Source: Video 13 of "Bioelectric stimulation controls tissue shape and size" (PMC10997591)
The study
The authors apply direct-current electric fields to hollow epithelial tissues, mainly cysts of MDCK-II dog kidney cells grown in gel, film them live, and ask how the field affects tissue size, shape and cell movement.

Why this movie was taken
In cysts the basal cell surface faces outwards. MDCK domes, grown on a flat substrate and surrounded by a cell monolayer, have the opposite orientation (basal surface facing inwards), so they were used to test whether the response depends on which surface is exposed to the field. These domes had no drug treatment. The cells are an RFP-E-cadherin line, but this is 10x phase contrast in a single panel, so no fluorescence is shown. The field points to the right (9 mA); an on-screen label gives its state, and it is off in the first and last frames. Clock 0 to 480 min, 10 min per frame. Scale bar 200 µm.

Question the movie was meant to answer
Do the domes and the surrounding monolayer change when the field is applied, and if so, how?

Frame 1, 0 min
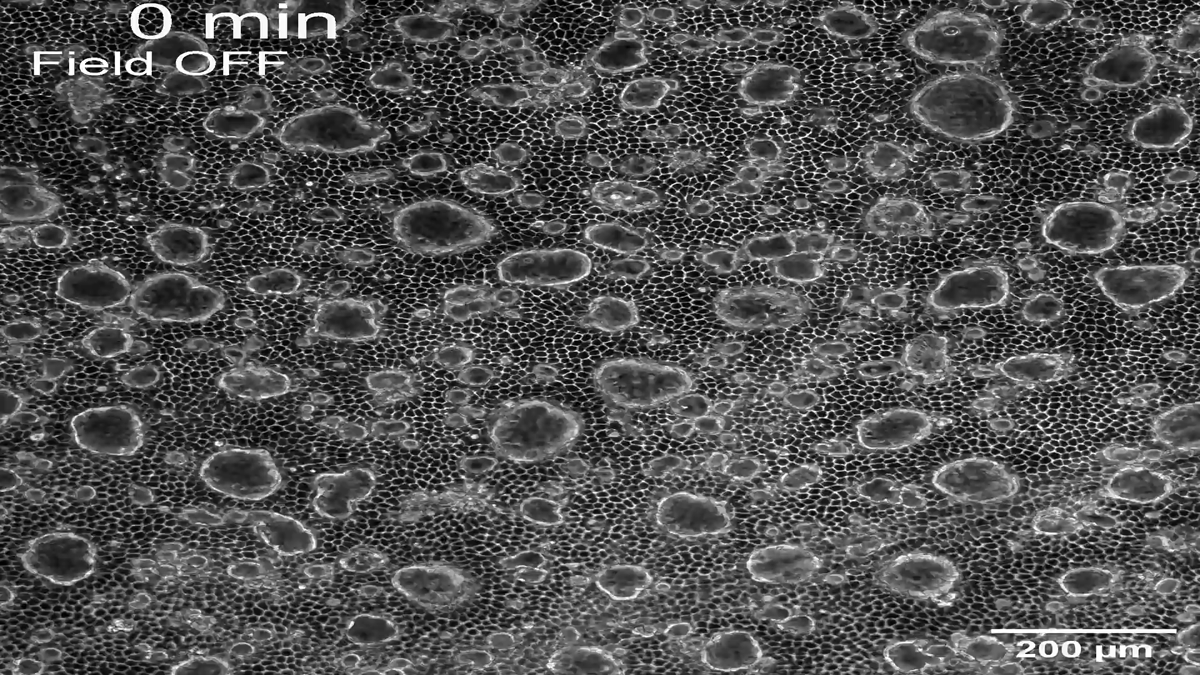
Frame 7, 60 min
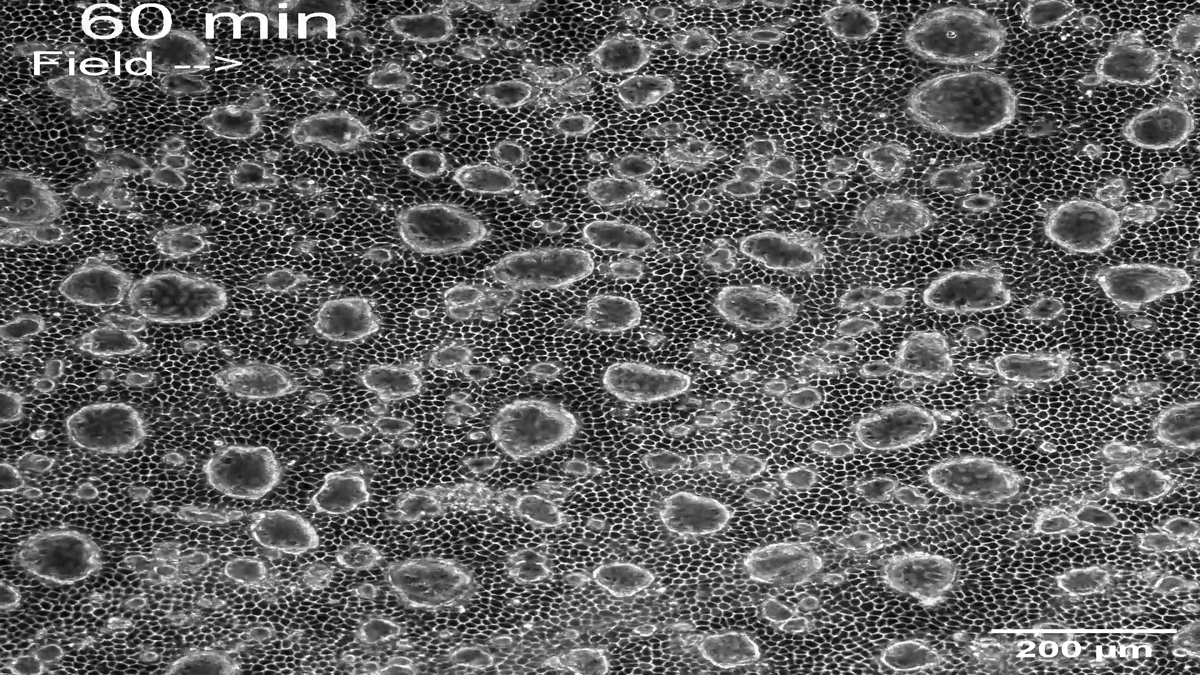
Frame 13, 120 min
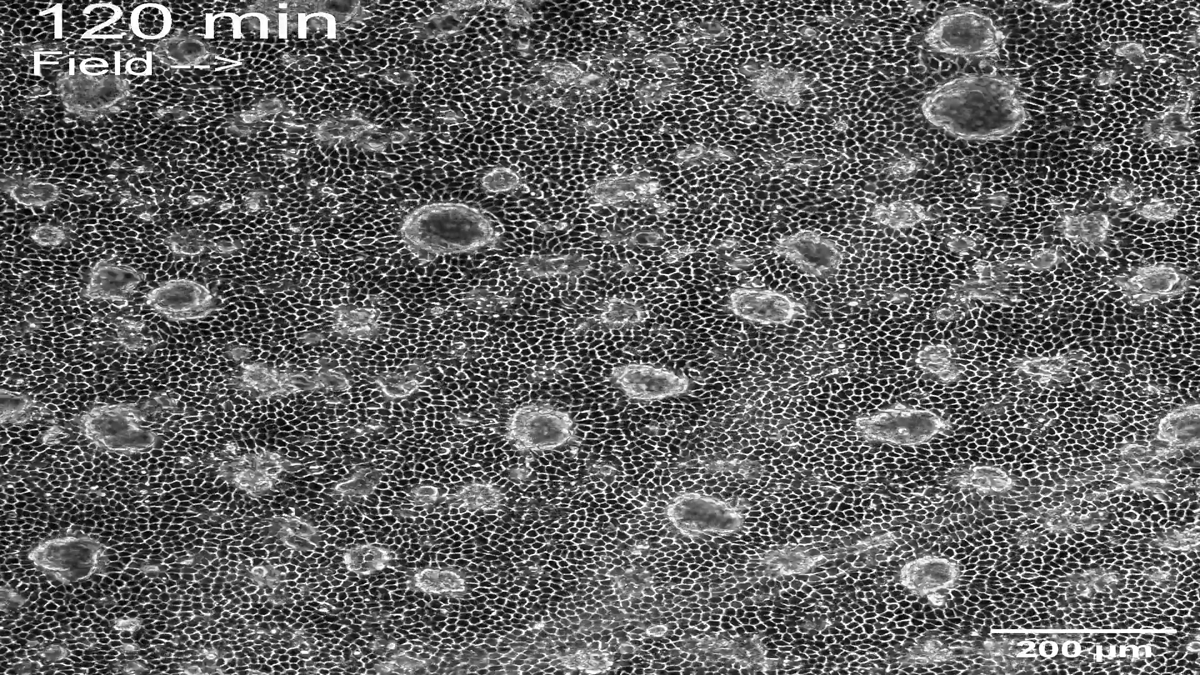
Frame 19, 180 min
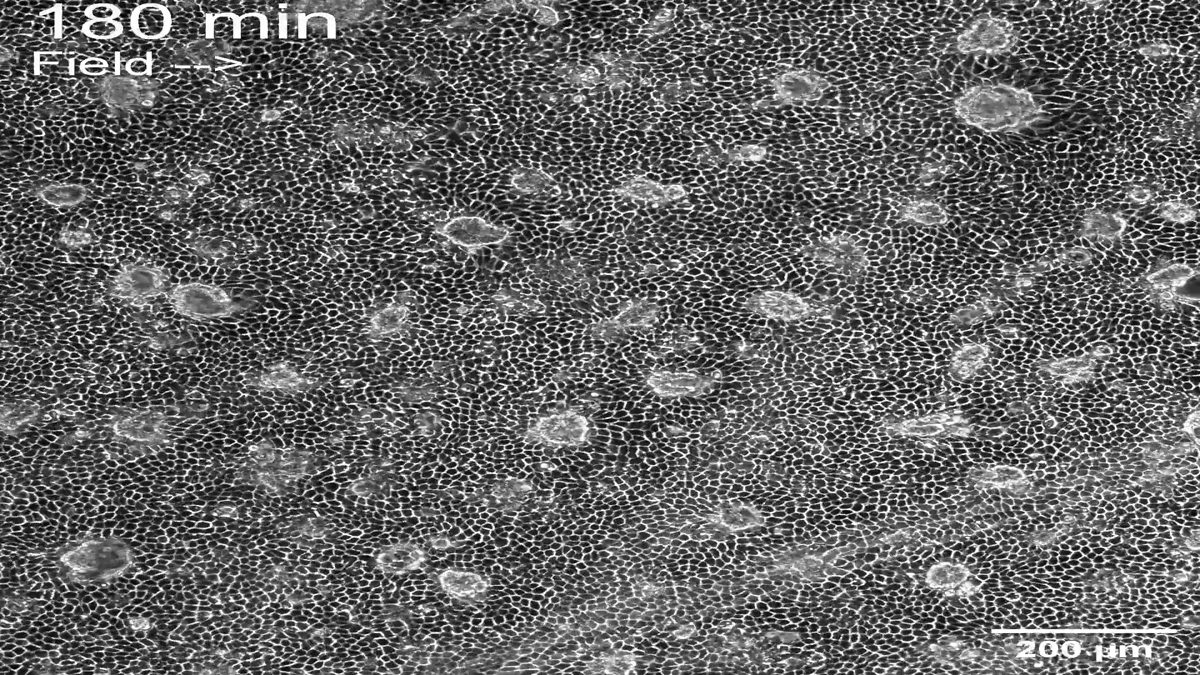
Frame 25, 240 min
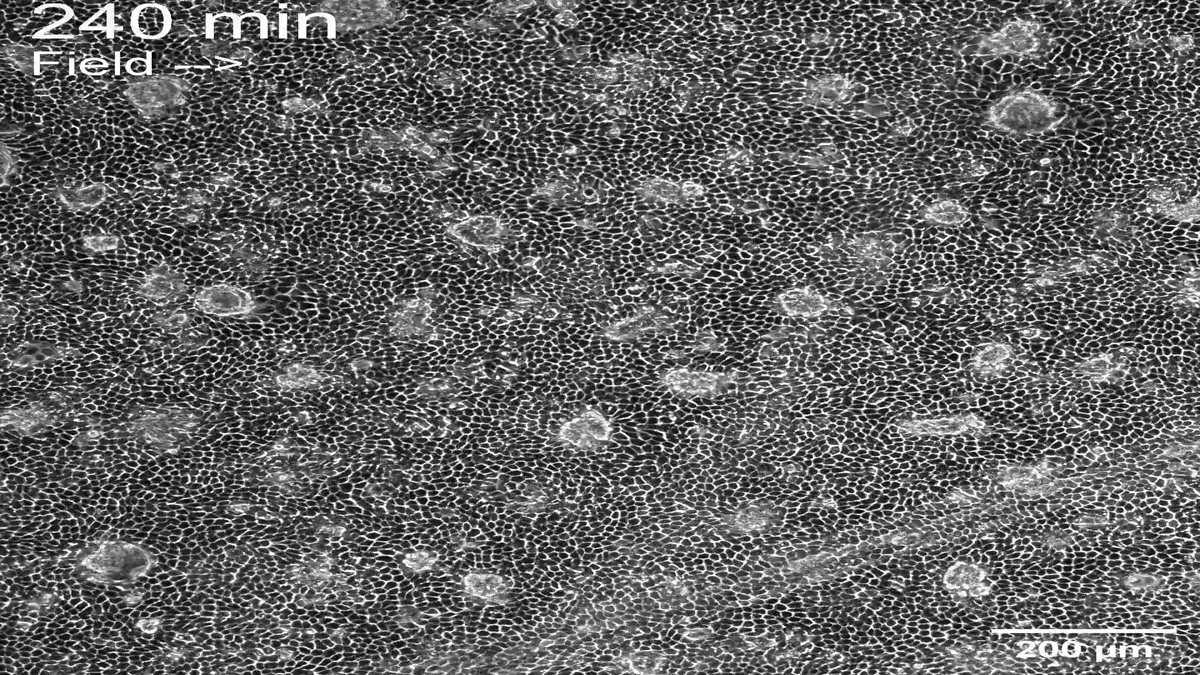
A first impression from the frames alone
Domes begin to drain before the sheet has measurably advanced. Between frames 7 and 9 many domes shrink or crumple, and the notes put net sheet movement below 1 µm at that time. Fluid balance or roof mechanics therefore responds faster than net migration, so movement of the sheet is unlikely to be the initial cause of drainage. Traction, junction tension or ion transport could still change before cells advance. The frames show the order but not the mechanism.

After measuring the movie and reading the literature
Some domes collapse before the cell sheet moves
In one movie, 23 of 55 fluid-filled blisters in a kidney-cell sheet lost over a quarter of their area in the first 10-minute interval labelled field on, before the sheet as a whole had moved along the field.

What cannot be tested comes first: no traction, leak, dome height, sham switch-on or faster imaging exists for this movie, so the cause of the drainage is open. The order of events is seen, in one 10-minute interval of one movie.

Between frames 7 and 8, the first interval labelled field on, the monolayer has no net motion along the field: -0.12±0.03 px, within the field-off range. The same measurement recovers synthetic shifts down to 0.2 px, and finds 1.2 px in the next interval and about 4 px later. In that interval 23 of 55 domes lose over 25% of their footprint and 13 of 55 over 50%, against 38 and 18 of 334 dome-steps before the field. Small domes are hit most. Crumpled roofs are visible by eye and contrast does not step. Both sides retract, and loss is unrelated to local sheet speed.

Several results limit this. 32 of 55 domes do not lose 25% at that time. Losses were creeping up over the field-off hour, from 5/55 to 9/57. A first segmentation missed the drop because it counted dim monolayer as dome. The cells are not still: small, non-directed displacements rise in the same interval, also far from domes, so force or junction changes could come first. By frame 9 the sheet has moved about 1.2 µm, so the first reader's bound is slightly low. A mirror test at switch-off was only suggestive.

With PI3K inhibited (Movie 15), dome area is larger 15 minutes after field on in 6 of 7 measured panels. Three of them dip at the first frame after switch-on, where focus and brightness also change, so an early brief shrinkage is not excluded. The field alone therefore need not drain domes, but the preparations differ and the inhibitor may affect transport. Early signalling or stress on the electrotaxis pathway is my best guess, at about even odds; altered fluid transport is the main rival.

A slow start of the sheet is known: a published MDCK fit gives an excitation time of 0.26 h. The source paper reports the deflation and suggests stress at the dome boundary; Supplementary Figure 19 shows endpoints and one velocity map. I did not find the order there or in nine searches. What is left as new is small: in 23 of 55 domes the loss precedes net sheet movement. This refines the paper's account and does not exclude stress as the cause.

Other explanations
1) Field-driven change in ion or water transport drains domes directly. For: domes respond before net motion; transport control is known in this system. Against: domes enlarge at the same current with PI3K inhibited, but this survives if the drainage transport needs PI3K. About 0.35.
2) Sheet advance pulls the domes open (simplest, displacement form of the paper's idea). Against: no net motion and no correlation with local velocity at 7->8. About 0.03 as initiator; plausible for later deflation. The paper's 'interstitial stress' wording is not excluded and belongs to the best explanation.
3) Drainage already under way before the field. For: losses >25% rise from 5/55 to 9/57 over the field-off hour. Against: 23/55 in the next interval is a step. About 0.05.
4) Heating, pH, perfusion or handling at switch-on. No sham; a check argues against it only across preparations. About 0.07.
5) Focus or segmentation artefact. For: the first segmentation did not show the drop. Against: contrast is flat and collapse is visible by eye. About 0.02.

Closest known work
Nearest: PMC10997591 (opened, source): same deflation, attributed to stress from electrotaxis; left as new is only the order, drainage in 23/55 domes before net advance.
PMC11186957 (opened): MDCK electrotaxis model, excitation time 0.260 h, adaptation 2.038 h; so the slow start of the sheet is known; passages read concern velocity only.
PMC8962779 (opened): strain-rate wave directionality jumps at the first time point of stimulation and the first after it; cites raised bulk intercellular stress; no hit for 'dome'.
PMC13440421 (opened): electro-inflation repeated; an MDCK colony contracts with apical-to-basal and expands with basal-to-apical field; no dome deflation in passages read.
PMC10690596 (opened): dome cells stiffer, stiffness tied to tension; no electric field in passages read.
PMC8307614 (abstract only): electrotaxis against strong adhesion damages leading edges; no domes mentioned.

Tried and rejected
First segmentation put the drop one frame later because dim monolayer patches were counted as domes at frame 8; replaced by local normalisation plus a rim test. Mirror test at switch-off did not give independent support: domes traced back from frame 37 rise 0.235 to 0.326 at 31->32 while the sheet still moves +1.4 px, but they were chosen because they later fill, regrowth had begun before the field went off, and the fraction growing (28%) equals the previous step. Correlation of dome loss with local speed: none. Drift, brightness and duplicate-frame checks: nothing that explains the effect.

